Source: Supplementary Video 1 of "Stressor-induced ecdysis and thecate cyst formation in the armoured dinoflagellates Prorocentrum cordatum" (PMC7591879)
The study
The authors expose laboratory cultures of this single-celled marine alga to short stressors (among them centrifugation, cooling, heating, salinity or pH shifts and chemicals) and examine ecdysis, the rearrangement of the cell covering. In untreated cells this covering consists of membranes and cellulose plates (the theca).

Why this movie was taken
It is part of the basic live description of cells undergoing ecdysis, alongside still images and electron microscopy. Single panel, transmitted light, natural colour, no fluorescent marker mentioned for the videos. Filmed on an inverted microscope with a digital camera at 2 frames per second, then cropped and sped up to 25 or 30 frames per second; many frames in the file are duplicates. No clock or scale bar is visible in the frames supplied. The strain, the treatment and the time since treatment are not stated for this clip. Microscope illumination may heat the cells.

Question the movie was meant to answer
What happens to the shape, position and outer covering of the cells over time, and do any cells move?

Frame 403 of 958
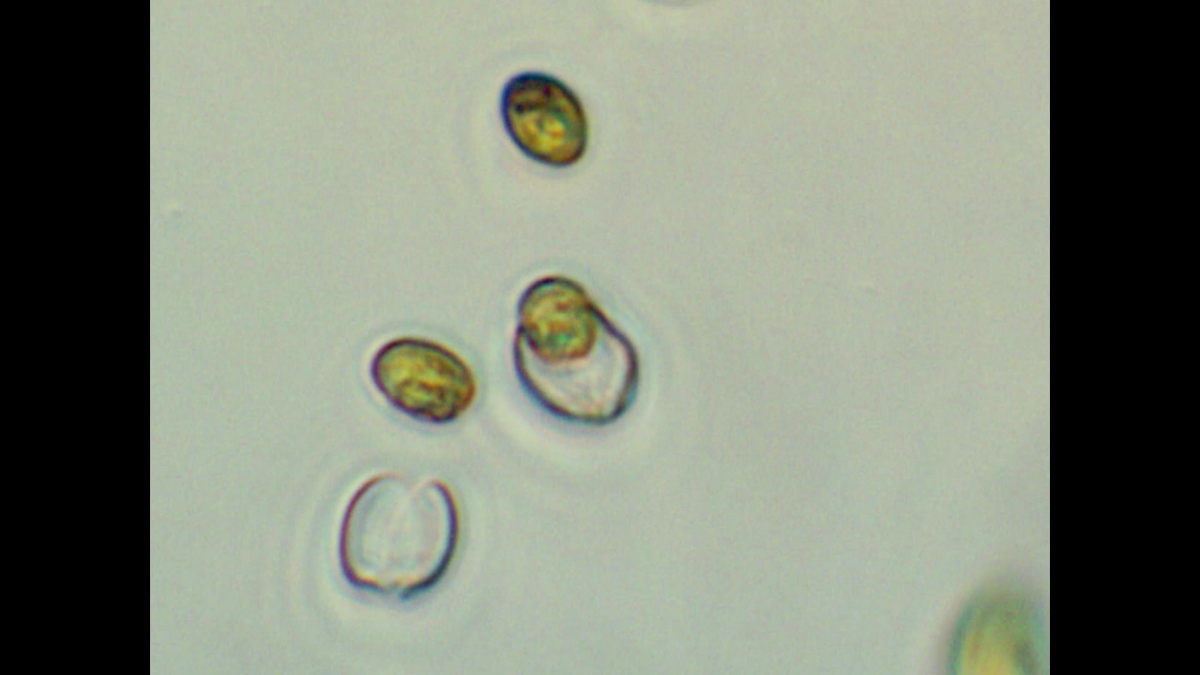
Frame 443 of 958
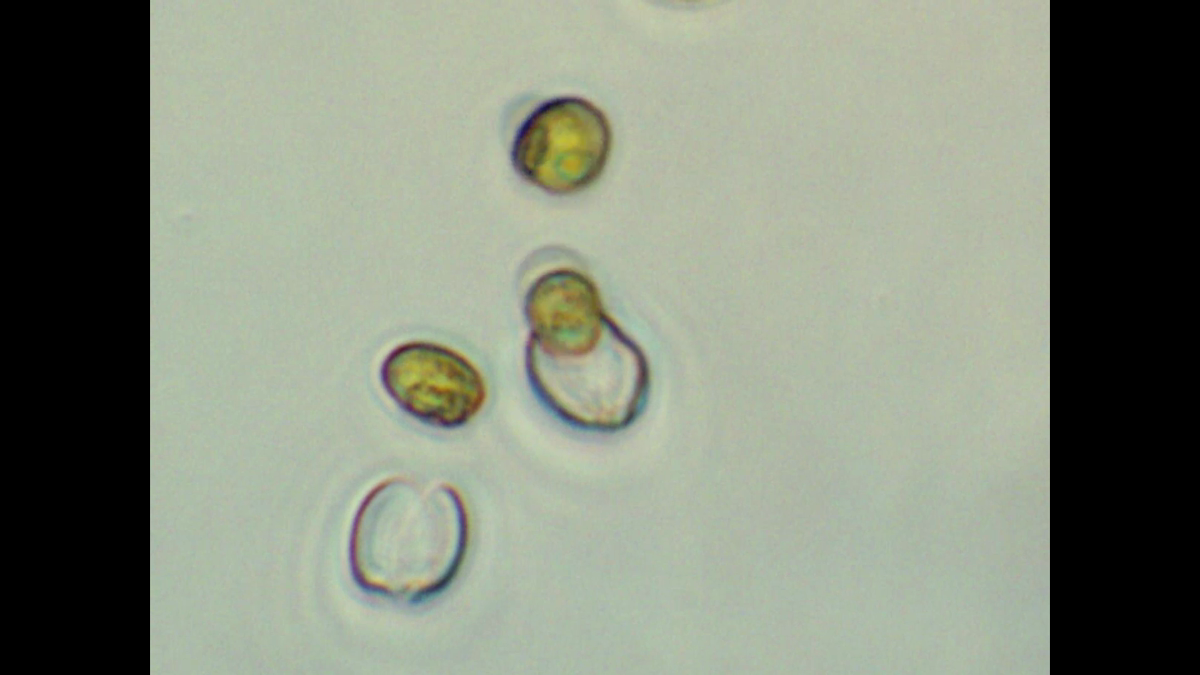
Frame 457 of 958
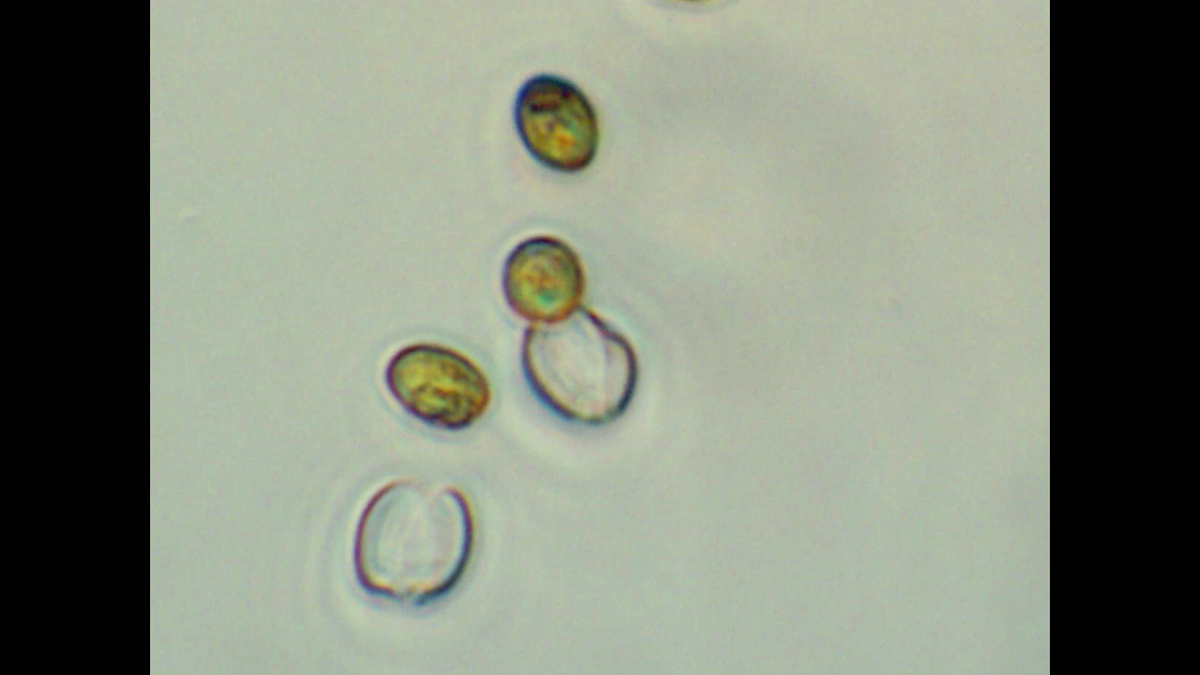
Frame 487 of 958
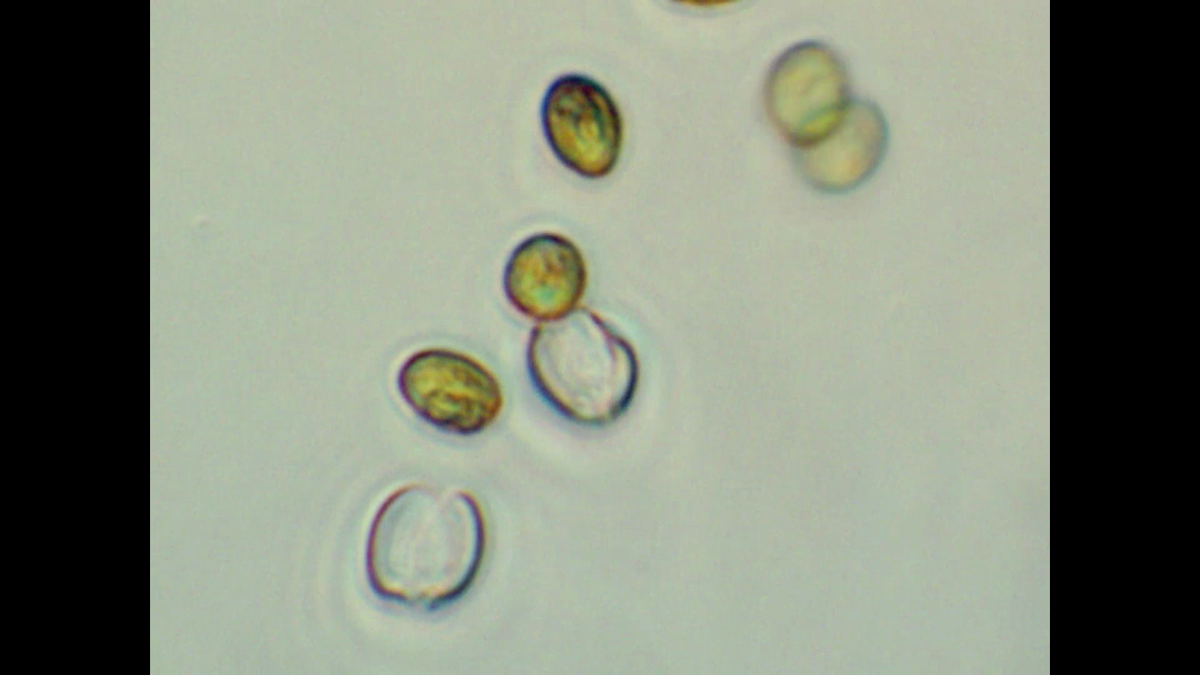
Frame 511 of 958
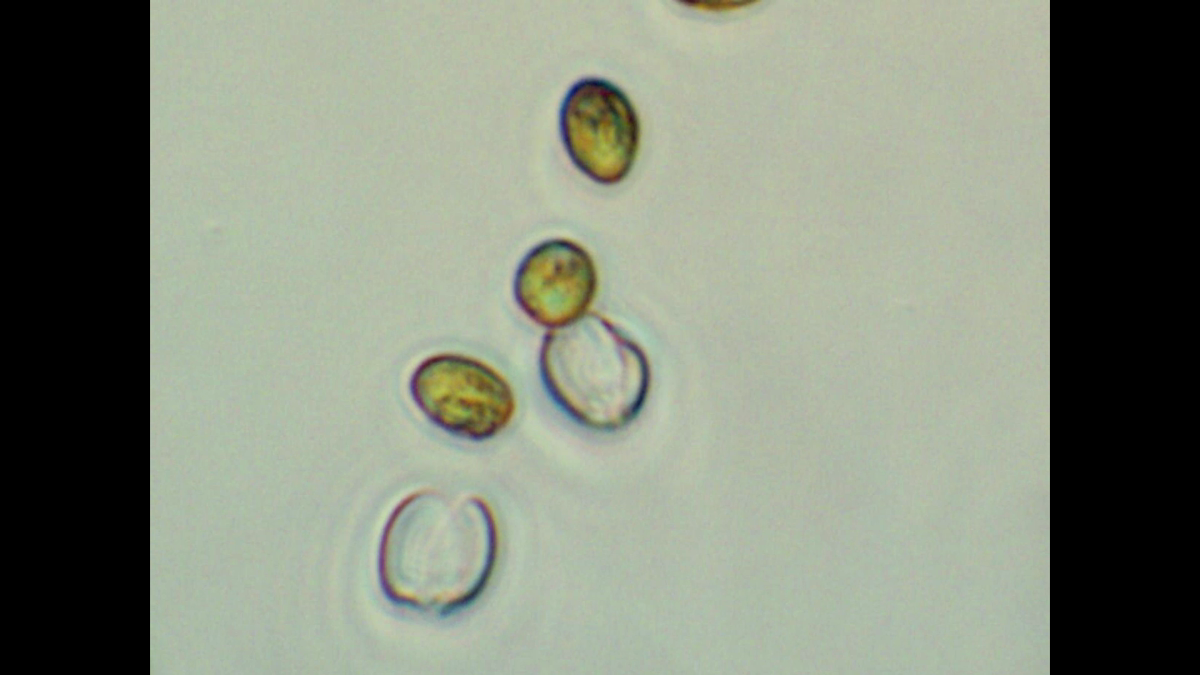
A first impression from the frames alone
Exit is a long stall, a slow creep, then a snap lasting one or two recorded steps. Frames: the round cell holds nearly the same depth in the rim to about frame 403, creeps slightly, jerks near 443 and is at the mouth by 457. There is no visible squeezing or swelling. The fast phase comes when the broadest part of the cell passes the lips. Inference: the lips could first hold the cell and then push it out once its equator has passed, like a pinched seed. The stall would then be mechanical rather than a biochemical wait. A flagellar stroke, a broken residual contact or an outside nudge would also give a jump.

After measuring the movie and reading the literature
Alga stalls halfway out, then pops free
In one film, one single-celled alga shedding its cellulose shell sat half out for most of the time, then jumped free within two or three recorded images while its shell narrowed; a second filmed exit was more gradual with no sign of the shell closing, so what drives the exit remains open.

What counts against the idea first. The decisive tests (edge-view gape, high-speed imaging, deflagellated cells) cannot be run on these files. The only repeat, Video 2, shows a stop-and-go exit with a gradual final passage and no detected closing of the theca, though the lip was hidden or poorly matched. So the snap is 1 of 2 filmed exits.

The first reader's description holds for that one cell. It sits half out from the first frame; cell plus theca lengthens by a mean of 0.14 px per recorded image over 70 intervals, partly by reorientation. It creeps about 1 and 4 px, advances about 7 px, then jumps 25-27 px by frame 447. Ghosted frames are blends of images about six file frames apart, so the exit spans two recorded images, nominally a second, and its true speed is unresolved. Smooth drift of neighbouring objects excludes a splice or stage jump. One correction: the equator was at the lips during the stall, not only at the snap (by eye, in projection).

The measurement adds one fact. The theca's outline keeps its width to within 0.4% through 441, then narrows 3.6% by 447 and 9-10% later, while the lone empty theca stays at 103.5-103.8 px through the same frames. Narrowing with release is seen. That the valves were strained, or pushed, is untested: turning of the theca fits almost as well, and most of the narrowing follows the exit.

The released cell then barely moves, a mild argument against swimming out. But leaving cells already bear flagella, so a flagellar tug is nearly as likely. A nudge also remains: a swimmer's shadow lay beside the cell at 431-435, another arrived at the sideways jerk, and the upper cell made its first large moves in the snap intervals, although a larger earlier swimmer had no effect. No dent appears in the cell. Still images point both ways: Fig. 1a has a waist at the mouth, Fig. 11i has widely parted valves.

The source paper, in the passages, supplement and nine figures seen, says only that cells escape. Title-and-abstract searches found no report of exit kinetics. I put lip release with theca closing at about 40%, flagellar tug 35%, for one cell, and claim nothing for the species.

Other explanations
1. Flagellar tug, about 35%. FOR: leaving cells already bear flagella (Fig. 10a, Fig. 11h-k), and Video 2's cell moves about after exit. AGAINST: in Video 1 the released cell hardly moves. UNTESTED: flagella are not resolved.
2. Outside nudge, about 15%. FOR: a defocused swimmer's shadow beside the cells at 431-435, another entering at 449 with the sideways jerk; the upper cell makes its first moves above 8 px (13.7, 11.2) in the snap intervals, 0 of 70 earlier intervals. AGAINST: a larger swimmer at 401-417 moved nothing; left cell and lone theca undisturbed, though possibly stuck down; upper cell and emerging cell moved in opposite directions; the upper cell stayed active later (above 8 px in 15 of 35). Matching ghosts in both cells follow from blending.
3. Broken residual contact, about 10%: would give a jump after a stall; not testable here.
4. Splice or stage jump: rejected.

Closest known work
Nearest: PMC7591879, the source (passages and figures opened): films and describes the same escape and shows flagella on leaving cells; what is left as new is the stall-creep-snap timing and the simultaneous narrowing of the theca, in one cell. PMC9959387 (passages opened): review of dinoflagellate ecdysis and excystment with Lingulodinium videos; notes shape change on excystment; no snap or lip mechanics in those passages. PMC12192581 (passages opened): cold-induced P. cordatum cysts, transcriptome; no exit mechanics found. PMC4070682 (passages opened): Colpoda ruptures its cyst wall with an expanding vacuole; same broad class of mechanically limited exit, different driver. PMC6433935 (abstract only, not opened): CesA1 knockdown impedes cyst-to-swarmer transition; not about exit from an old theca.

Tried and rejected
Splice or stage jump. Rear-theca template tracking failed as the outline changed after the exit, so contour fits were used. Pigment rear-edge values jump at some early frames (21, 61), so total length is the main measure. Coincidence with the upper cell discounted after the 6-frame blending was found. Colour tracking in Video 2 is noisy; timing rests on images. A tilt model of the theca fits 447 poorly (rms 1.11). Video 2 lip tracking recovers an imposed 3 px shift (3.02) on a clean frame, but real post-exit matches are weak.

